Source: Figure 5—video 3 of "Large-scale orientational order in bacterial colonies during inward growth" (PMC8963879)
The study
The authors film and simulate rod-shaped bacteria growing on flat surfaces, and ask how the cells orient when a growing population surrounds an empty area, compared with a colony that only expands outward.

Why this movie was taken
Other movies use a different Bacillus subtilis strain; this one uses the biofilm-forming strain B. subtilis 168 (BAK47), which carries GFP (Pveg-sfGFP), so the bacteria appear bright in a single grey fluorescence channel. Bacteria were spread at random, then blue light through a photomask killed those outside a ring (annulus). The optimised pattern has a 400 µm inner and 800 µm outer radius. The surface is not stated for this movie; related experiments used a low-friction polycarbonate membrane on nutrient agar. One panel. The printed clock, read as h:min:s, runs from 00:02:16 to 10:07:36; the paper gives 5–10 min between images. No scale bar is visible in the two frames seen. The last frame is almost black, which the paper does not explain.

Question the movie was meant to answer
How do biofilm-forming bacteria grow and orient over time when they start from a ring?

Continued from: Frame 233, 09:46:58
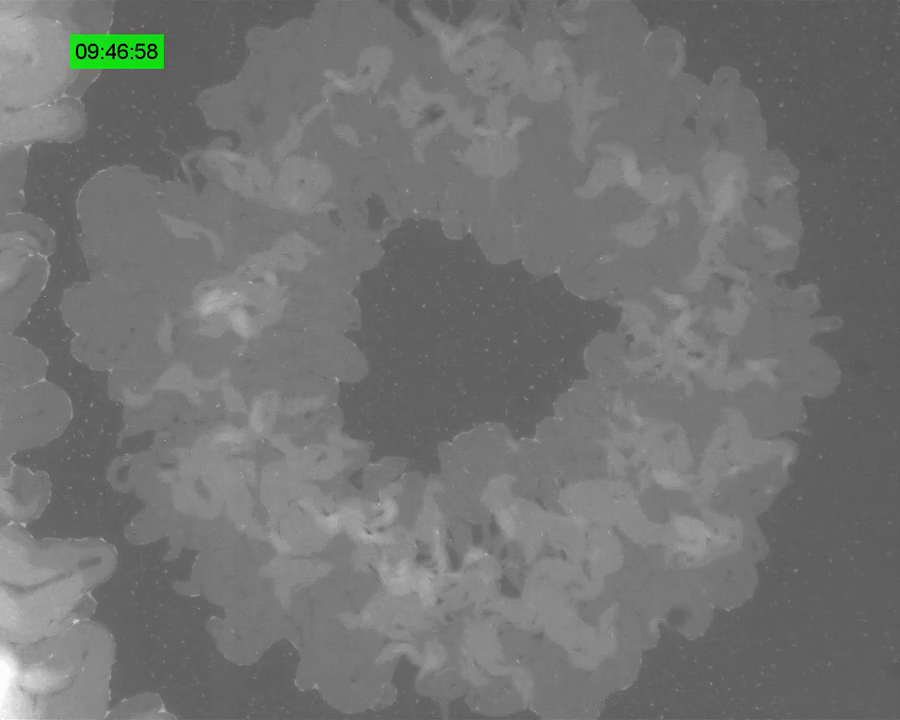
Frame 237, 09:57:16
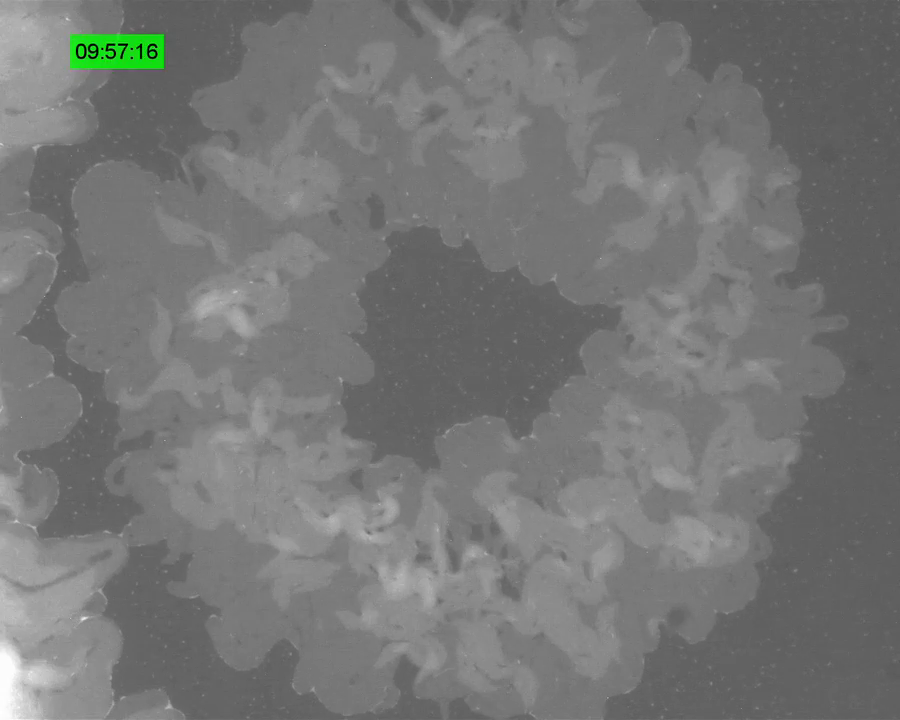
The ring has lost its free outer edge at one point: a lobe at its lower left now meets the tip of the growth spreading from the left border. Both fronts close the gap, but the border growth does most of it, advancing about three times as far as the ring's left flank in the same ten minutes. It is probably pushed by a broader, multilayered population behind its edge. A bright seam of specks remains at the contact, probably killed cells trapped between the fronts. There, cells can no longer relieve pressure by advancing, so compression may build locally, although no new stacking is evident at the seam yet.

Elsewhere the earlier trends continue. Second-layer patches broaden and merge, especially on the lower left flank, and now cover about a third of the sheet. The clearing loses roughly a tenth of its area, with its bottom lobe pushing inward most, the top and left lobes following, and the corners at the right and lower left still lagging. The sealed pocket at the upper left persists, so cells have not yet filled it. Rod direction remains unresolved at both fronts.

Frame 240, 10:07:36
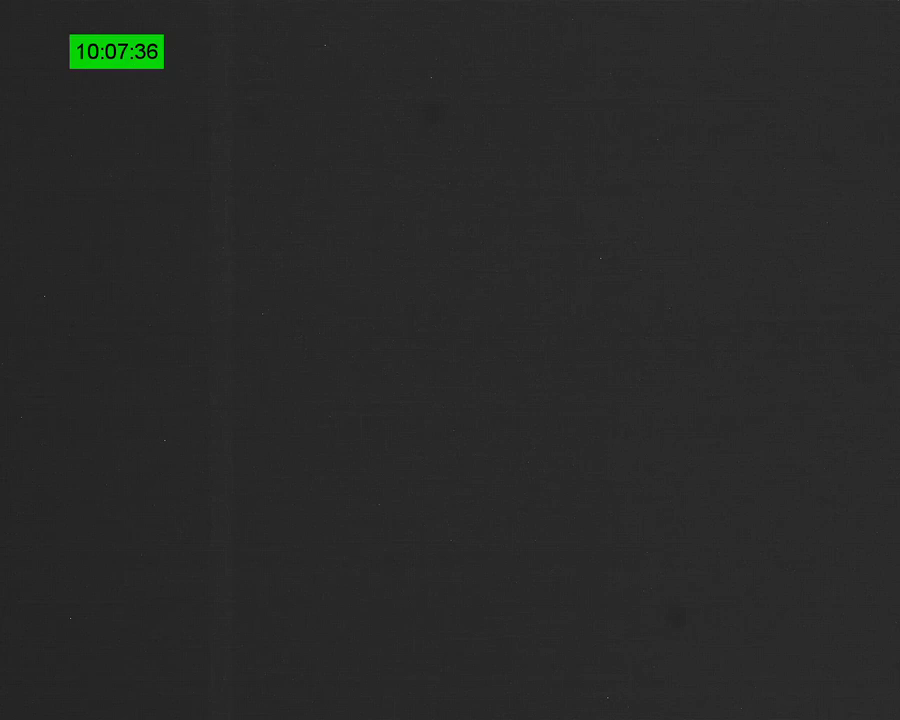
The bacteria cannot be followed over this last interval, and the sudden darkness almost certainly says nothing about their physiology. The sheet, its stacked layers, the border growth and the killed specks all vanish together, leaving only a faint even background in which fixed dust shadows can still be made out. The camera was therefore probably still recording, with the excitation light off or blocked. Cell death or lysis would be unlikely to erase everything so evenly, including specks that had kept their signal for ten hours. Growth could dilute GFP only slightly in ten minutes: even if synthesis stopped, the doubling time of roughly one and a half to two hours seen over the preceding hours would remove about 5 to 10 percent, and mature sfGFP is very stable. The few remaining pinpoints do not outline any colony, and are probably camera noise.

The last readable state is therefore 09:57:16: a partly stacked sheet still closing its clearing and newly touching its neighbour. Whether the clearing would seal, and how rods orient at either front, remains unanswered here.

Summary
*B. subtilis* rods lengthen and divide along their own axis. When daughters stay joined, growth pushes chains into neighbours, and contact, friction and confinement decide whether they slide, bend or stack. Here, founders in the ring (00:02) were already longer than the specks in the light-treated centre, which never visibly grew. The founders grew steadily but slowly, the area they covered doubling in roughly two hours, and mostly in place. This fits growth near room temperature, as used before for this strain (PMC6533293), though the temperature here is not given. By 00:55 some filaments had become arcs. By 05:08 thicker strands, probably bundles of chains, had bent and met in a loose mesh. Until then, growth mostly filled gaps and hardly moved either edge.

From about 05:40 a knot by the inner edge began to stack. By 06:30 bundles were fusing into patches, and by 07:53 they covered four fifths of the ring. With internal space nearly gone, both fronts advanced as lobes, and brighter, sharply bordered patches, probably a second layer, grew from under one percent of the sheet at 07:53 to roughly a tenth at 09:05 and a third at 09:57. The clearing shrank unevenly, and the outer front touched growth from the left border. The dark frame at 10:07:36 is probably an illumination failure, so the clearing's fate is unseen.

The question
The movie answers this partly. It clearly shows how growth proceeds: separate founders (00:02, 00:55), a mesh (05:08), then a lobed sheet with probable stacking and two advancing fronts (09:05 to 09:57).

It does not clearly answer orientation. While strands can still be followed, to about 07:53, they show no strong preference: within the ring their directions nearly average out, with only a weak tendency to lie along both edges at 06:30. Tips reaching into the clearing point mostly inward at 05:08, but that partly reflects which tips get there, and the bias fades as the edge fills. After fusion, cell direction is unresolved, and lobes cannot stand in for it. A companion movie at single-cell resolution (Figure 1—video 1, a *B. subtilis* strain that does not chain, BAK51) does show rods turning toward a shrinking hole, so the same inward flow might align cells here late on. I cannot confirm it for this chaining strain; higher magnification is needed.

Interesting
First, brighter patches arise mostly near the middle of the ring while both fronts stay mostly dim. Pressure may be highest inside and trigger stacking. The companion ring of the 1138 strain (Figure 5—video 1) does the same, mostly once its sheet has closed, so chaining is not required. Chaining may still help start it early, as at the knot where stacking began among open pockets, and colliding bent chains are predicted to lift off (PMC6533293). I am fairly confident of the location and moderately confident of the layering. Confocal stacks, with friction varied, would test this.

Second, growth fills pockets before the edges move. I first suspected persistent chaining, but the 1138 ring, which grows as compact stubby patches rather than long curved strands, fills its pockets with about as little inward movement. Chaining therefore probably shapes how space is filled, through bending and folding, rather than whether it is filled first. This rests on one movie of each strain; repeats at matched seeding density and growth rate, including a matrix-deficient mutant, would test it.

Third, probably killed specks keep their signal to 09:57 and collect at the moving fronts, especially between lobes. Dead cells may stay intact for hours and be swept up as debris, perhaps slowing fronts locally. I am fairly confident of the persistence and sweeping, but the effect on speed is a guess. Viability staining and rings with different amounts of debris would test it.

